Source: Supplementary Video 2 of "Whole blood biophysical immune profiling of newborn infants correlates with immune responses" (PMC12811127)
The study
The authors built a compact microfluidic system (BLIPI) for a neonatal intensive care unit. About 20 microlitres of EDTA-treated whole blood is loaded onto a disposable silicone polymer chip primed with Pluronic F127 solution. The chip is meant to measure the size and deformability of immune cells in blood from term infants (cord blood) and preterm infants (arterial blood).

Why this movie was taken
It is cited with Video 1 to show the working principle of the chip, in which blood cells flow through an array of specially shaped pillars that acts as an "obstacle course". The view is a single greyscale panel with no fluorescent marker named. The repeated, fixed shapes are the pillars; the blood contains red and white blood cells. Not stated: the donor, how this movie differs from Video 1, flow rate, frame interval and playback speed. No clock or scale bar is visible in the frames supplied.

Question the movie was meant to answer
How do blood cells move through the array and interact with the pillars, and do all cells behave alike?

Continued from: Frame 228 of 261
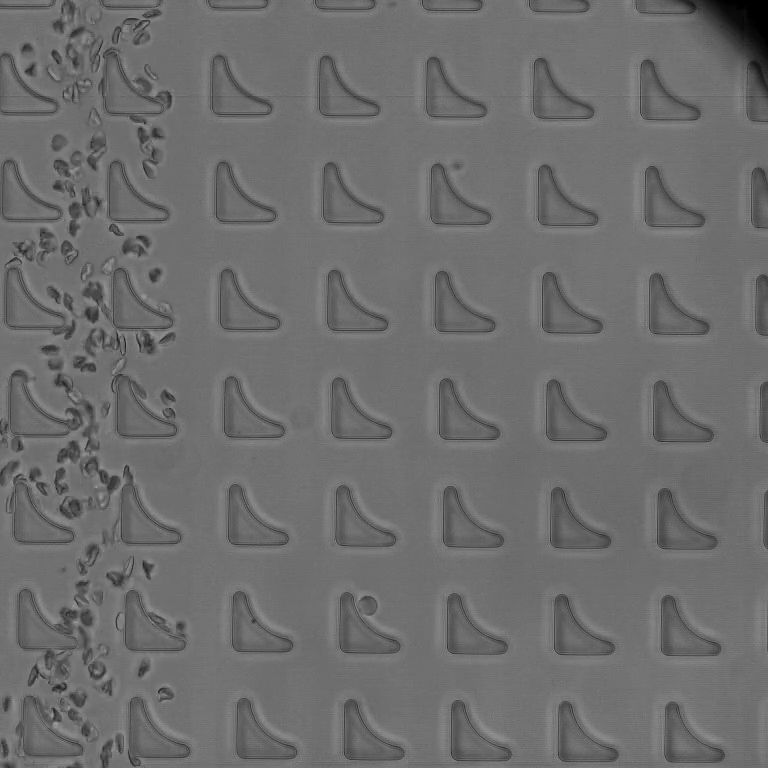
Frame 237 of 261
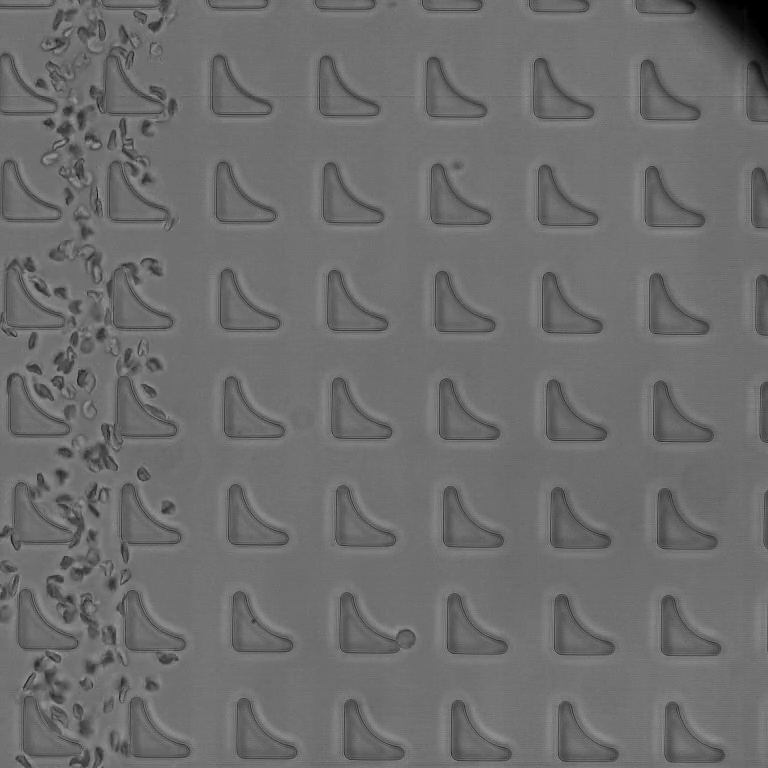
The array is splitting the probable red cells at successive second-column pillars, and where a cell meets the dividing flow seems to decide its route. Two cells wrap a toe together, peel off within about three frames and drift, separated, to the next pillar's concave side, so both take another bump step. Meanwhile, a pointed cell resting on that next pillar's tip turns onto the straight inner side and appears to slip down to the corner. One pillar farther downstream, a dark angular cell starts slightly toward the concave side, drifts across the tip and ends on the inner side. Because these cells cross without first flattening on the face, pliability alone probably does not set the outcome; orientation and depth could contribute.

On that last pillar, a flattened disc wraps the toe as a crescent and comes free beneath it within about four frames.

The newcomer, a probable leukocyte, slides from near the tip to the toe in nine frames, still round and still in bump mode.

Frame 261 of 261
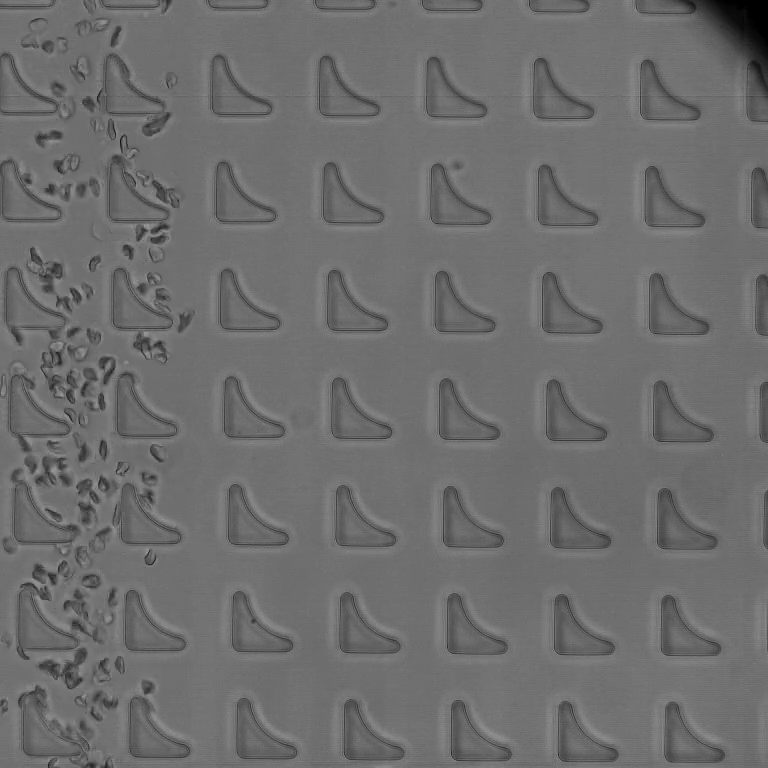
Two probable red cells that left the same second-column toe together now show how far pace can differ within one lane. A compact, dark, angular cell clears the next toe about nine frames after the shared one, swings back, rides down the following pillar's concave side and rounds that toe about 13 frames later, then returns to the next tip. It hardly flattens, probably because its orientation or stiffness keeps its effective size large. Its flatter partner drapes near a tip, slides along the face and wraps the toe, taking about 24 frames over the step its partner made in nine. It bumps too, so deforming does not ensure slipping through.

The newcomer, a probable leukocyte, completes another bump, still round, before leaving downstream. It takes about 20 frames toe to toe, slower than its earlier 15 to 16, so its pace was not fixed. The red-cell core still passes at its original speed, so a general loss of flow is unlikely; a change in depth or in distance from the wall is possible.

Overall, cell class alone does not set the path: effective size, orientation and where a cell meets the dividing flow probably all contribute.

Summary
The pillar array sorts newborn blood by where cells meet dividing flow, which probably depends on effective size, stiffness and orientation. Three round cells, probably leukocytes, travel one column, sliding down each concave face, rounding the toe and swinging back to the next tip. The first, darker and only about 70% as wide as the others, takes about 27 frames per pillar and leaves near frame 77. The second takes about 26–28 frames per pillar until about frame 133, then slows to about 40, pauses on a tip at frames 200–207 and crosses to the straight side by frame 219. The third, entering near frame 133, takes 15–16 frames per pillar, later about 20, and bumps until it leaves at the end.

The far more numerous, probably red, cells run in a nearly straight stream across the tilted columns, the core passing a pillar about every seven frames throughout. Along its fringe, cells flatten on faces, wrap toes as crescents and come free, some within a few frames and others after twenty or more. Many bump, several at two or three pillars in a row from the first frames on; others reach a tip and slip down the straight inner side, so the fringe thins downstream.

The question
The movie answers this partly: it shows how cells interact with pillars, and they do not behave alike. Probable leukocytes stay visibly round and mostly bump (frames 34–219), whereas many probable red cells drape, flatten and release (frames 34, 133, 160, 219). The split is not absolute. One round cell changes lanes at frames 207–219, and red cells use both routes throughout. Contacts look transient, with no clear lasting adhesion. In a companion clip with the pillars reversed, so that cells meet a flat edge, round cells bump too and can creep along that edge. The movie cannot confirm cell identity without a marker, or separate size from stiffness or depth. Three round cells are too few to generalise, and red cells in the dense core cannot be followed individually.

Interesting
First, the second round cell switched from bumping to slipping at frames 207–219 after six bumps and a pause on a tip. It may lie near the critical size, or have been offset by chance. The switch is clear; the cause is uncertain. Tracking many cells of measured diameter, alongside calibrated beads, would show whether switching peaks near one size.

Second, the two round cells of equal apparent diameter moved at different speeds, about 15 versus 26–28 frames per pillar or slower, and both slowed later, along the wall and in open fluid alike, while the red-cell core kept its speed. Depth, distance from the wall, weak wall friction or cell properties could explain this; I am confident of the difference, not the reason. Focus-resolved imaging with CD45 and subset labels, and altered surface coating, would separate these.

Third, probable red cells that stay compact and off the wall often bump repeatedly and fast, about 7–15 frames per pillar, while cells that fold around a toe often slip at the next tip, as four did at frames 133–160. In simulations of inverse-L pillars, stiff red cells are bumped and soft ones slip (PMC12113680). Exceptions occur here: some draped discs bump again and some compact cells slip. Moderate confidence in the paths, low in the cause. Comparing untreated with mildly fixed red cells, and staining for reticulocytes and fetal haemoglobin, would test whether stiffness, age or type matters.

